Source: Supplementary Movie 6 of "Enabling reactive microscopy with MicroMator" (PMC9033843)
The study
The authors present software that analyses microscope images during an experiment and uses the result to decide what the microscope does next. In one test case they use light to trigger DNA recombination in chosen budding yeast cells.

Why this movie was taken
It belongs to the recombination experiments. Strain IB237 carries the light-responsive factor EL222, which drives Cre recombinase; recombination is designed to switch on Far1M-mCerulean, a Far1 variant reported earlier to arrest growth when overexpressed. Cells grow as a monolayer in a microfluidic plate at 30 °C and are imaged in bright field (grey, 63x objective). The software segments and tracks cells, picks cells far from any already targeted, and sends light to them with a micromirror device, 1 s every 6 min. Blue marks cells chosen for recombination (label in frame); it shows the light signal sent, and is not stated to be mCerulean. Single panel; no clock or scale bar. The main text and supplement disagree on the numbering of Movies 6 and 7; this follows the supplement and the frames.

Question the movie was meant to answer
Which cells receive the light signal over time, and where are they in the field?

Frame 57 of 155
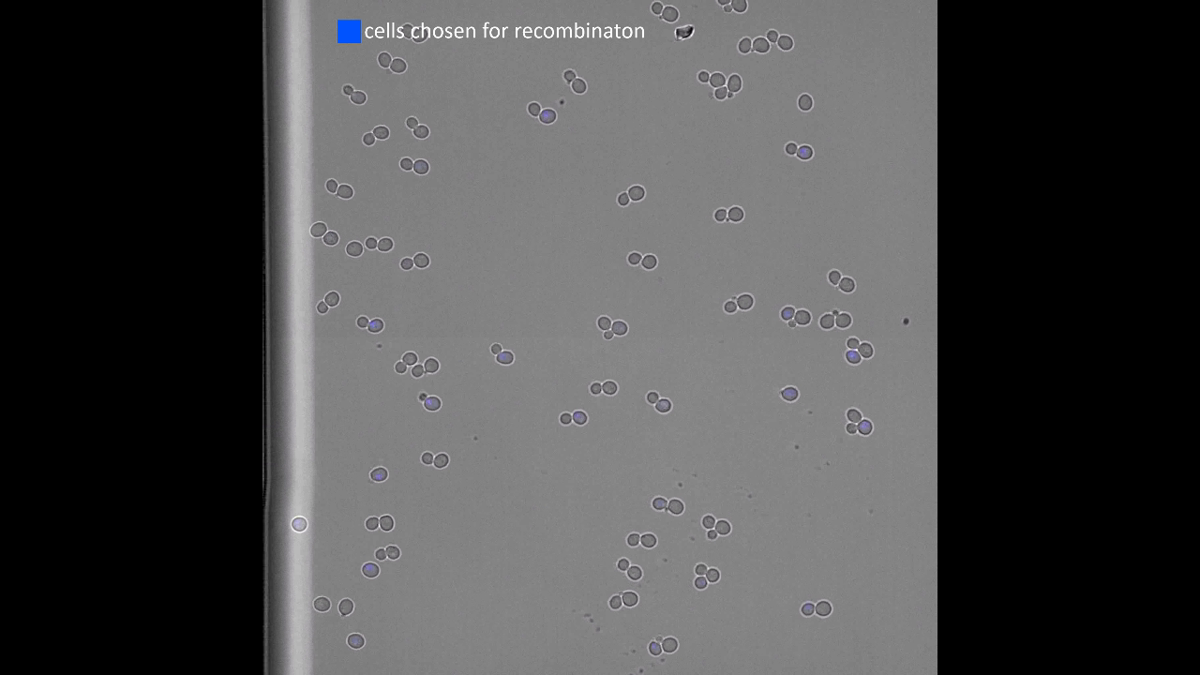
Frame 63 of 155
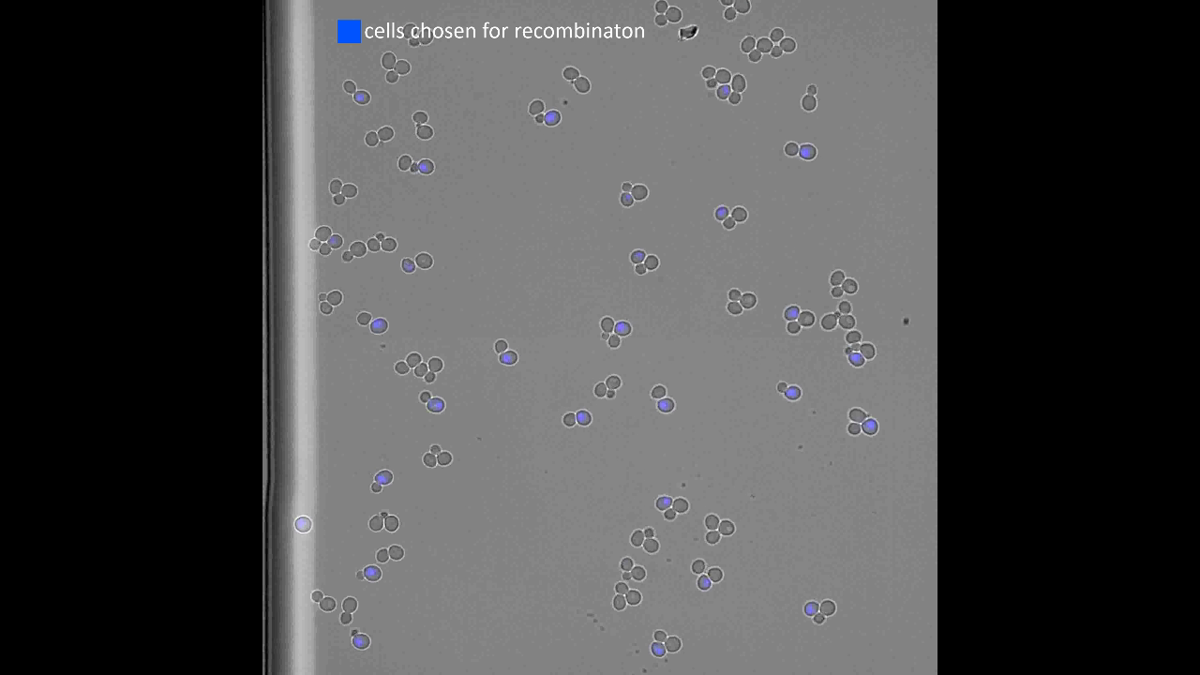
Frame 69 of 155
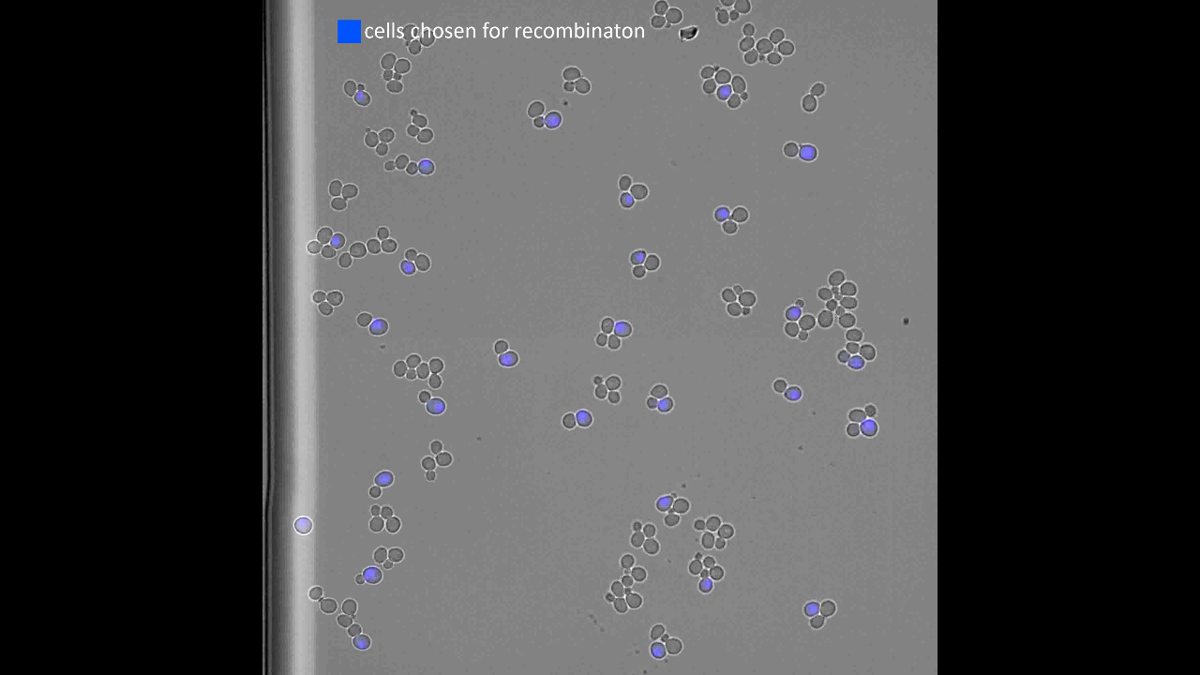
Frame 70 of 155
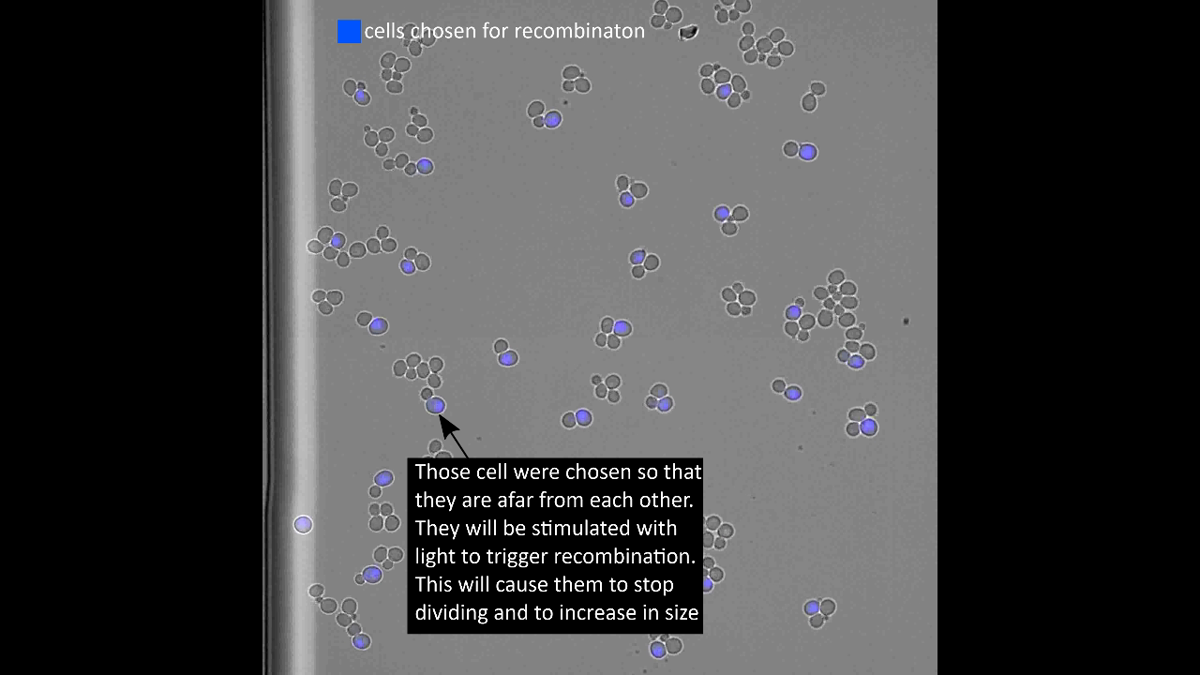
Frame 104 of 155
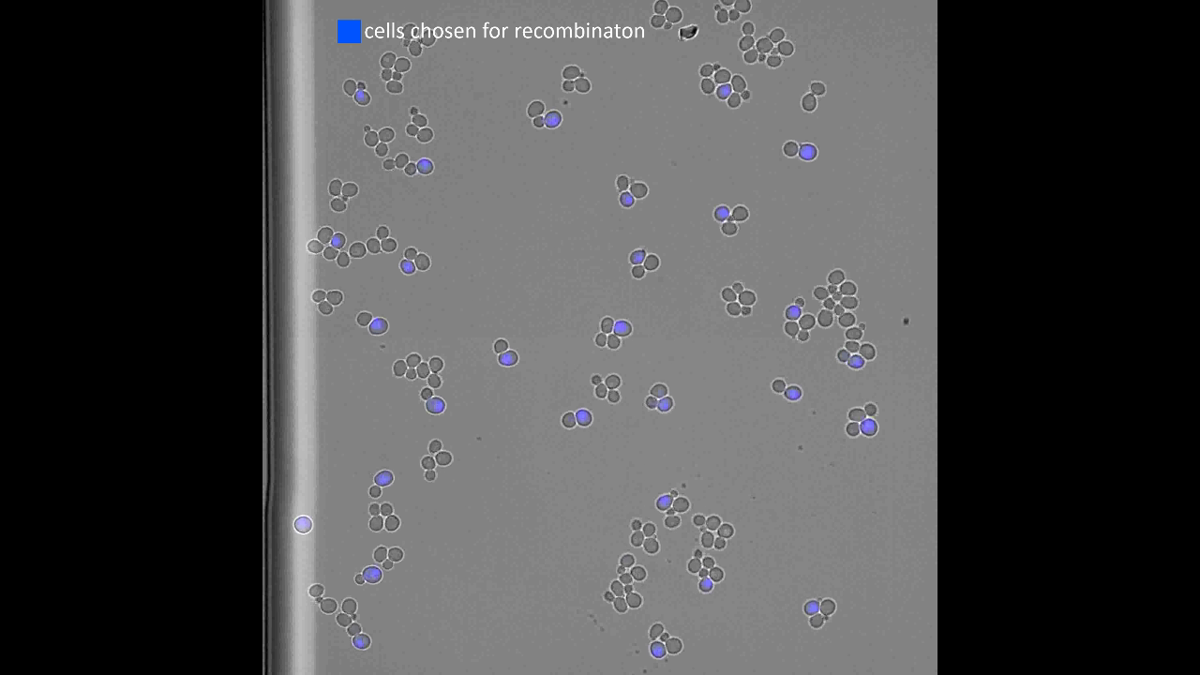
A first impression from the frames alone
Unmarked daughter of a targeted mother pauses, becomes pointed, then buds only after its mother dies. The frames show this partner emerging as a bud on a cell that already had the tint. It reaches full size by about frame 70 and adds no visible bud through frame 115, while nearby unmarked groups multiply. It becomes pointed at about 118, shows a narrow-necked bud by 121 as the mother collapses, and then makes only a small group by 142. A recombined locus and Far1M protein should both pass to buds formed after or during recombination. The daughter may therefore carry a temporary G1 restraint that the mark does not show. Inherited protein that later dilutes would explain recovery better than a stable recombined locus. Natural daughter G1 delay, stray light or poor condition are alternatives.

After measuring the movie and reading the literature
Daughters of light-targeted yeast also pause before budding
In 7 of 7 clearly scoreable cases, a bud formed by a light-targeted yeast cell waited longer before making its own bud than any of 5 unlit daughters, and the authors' own figure shows that the daughter in this very pair had been switched on too.

What the movie cannot show comes first: genotype, G1 state, a light-only control, or Far1M in the daughter after its mother dies. The first account is also wrong on order. The daughter is pointed at frame 117 and has a clear bud at 119, while its mother collapses only between 120 and 121. Her death does not release it.

The delay itself is there. The partner appears as a bud at 51-52 and makes its own bud about 33 movie frames later, about 200 minutes if frames follow the stated 6-minute interval; frames 70-104 are a still hold. It nearly doubles in outlined area meanwhile. In 7 of 7 scoreable targeted lineages this interval was 26 frames or more. In 5 of 5 unlit daughters it was 22 or less. I scored by eye, unblinded. Two further groups could not be scored. One bud in the (867,424) group took only about 20 frames, and two groups with untargeted cells marked recombined show no obvious stall; parentage is unclear in all three.

The source paper supplies the missing fluorescence. Fig. 4d shows this field and labels this very pair: mother 'targeted + recombined', daughter 'nontargeted + recombined'. It also gives lower offspring counts for targeted cells, and the text says arrest was incomplete. In the movie, blue behaves like mCerulean recorded through the targeting light. The daughter's own blue exceeds the mother's halo several-fold at equal distance. No mark means not illuminated, rather than unrecombined.

Best reading: the daughter is recombined and Far1M lengthens its first cycle, probably G1. Inheritance from a mother that recombined before or around division is favoured. Stray light is a serious rival, since partners that seem not to descend from the target are also marked recombined near two other targets. Light damage is not excluded, as four lit mothers collapse.

Recovery by dilution of inherited protein is not supported: the daughter is scored recombined shortly before budding, and three targeted mothers bud while brightly blue. A sister strain with ATAF1 feedback arrests fully for 15 h (PMC8492667), which fits a weaker dose here.

What I did not find in the text read, or in Fig. 4 and Supplementary Fig. 10, is the timing: one long cycle, then 13-15-frame cycles in 3 lineages. That might be a switch-like escape. Overall, it is a designed effect reaching the daughter, already displayed by the authors.

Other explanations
1. Ordinary daughter G1 delay (known; PMC2756959): unlit daughters 5 of 5 at 22 frames or less against 7 of 7 at 26 or more; ~5% as full cause.
2. Stray light recombining the daughter itself: masks are eroded against bleed-through, but blue in the daughter shows light reaches it late, and non-descendant partners of two other targets are marked recombined. ~30% as the route; it still gives a recombined daughter.
3. Light damage or poor condition: the central, 575, 621 and 867 mothers all collapse. Delayed daughters keep enlarging and three then cycle at 13-15 frames; no light-only control. ~12%.
4. Glow from the mother explaining the daughter's blue: tested, and the daughter's side exceeds other sides in the central pair several-fold; weaker, about two-fold, in 800/150 and 372/325, where optical contact could contribute.
5. Mother's death releasing the daughter: rejected by order; 800/150 and 575/420 daughters bud beside intact mothers.
6. Inherited protein only, locus unrecombined: no genotype; ~10%.

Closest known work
Nearest: PMC9033843 (source, opened): same pair, same recombined daughter, slow growth, incomplete arrest. Left as new: only the timing and shape of the daughters' first cycle.
PMC8492667 (opened by keyword): sister strain, light to Cre to ATAF1 to a FAR1 variant, with ATAF1 feedback; complete arrest for 15 h, later escape by cassette loss. Differs: no feedback here and budding resumes within ~3.5 h; nothing on untargeted daughters in the passages read.
PMC2756959 (opened by keyword): normal daughter G1 delay; the baseline, shorter in the unlit cells here.
PMC10359942 and PMC5364389 (abstracts only): p21 made in the mother's G2 sets daughter arrest in animal cells; same logic, different inhibitor.

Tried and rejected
Mother's death as trigger: bud precedes collapse. Blue as a pure software mask: it is patchy and rises with time, and Fig. 4b says targeted cells are imaged through the DMD; an unmarked cell is unlit, not shown to be unrecombined. Early frames 48-55 have a bluish haze, so display scaling may affect the early rise. Hold frames hide no growth. Automatic segmentation failed on clumps, so intervals were scored by eye. Groups 638/255 and 407/267 were re-examined as possible counter-cases and stay ambiguous. Movie 7 unusable as control. Searches 24, 34 and 36 gave no closer yeast case.

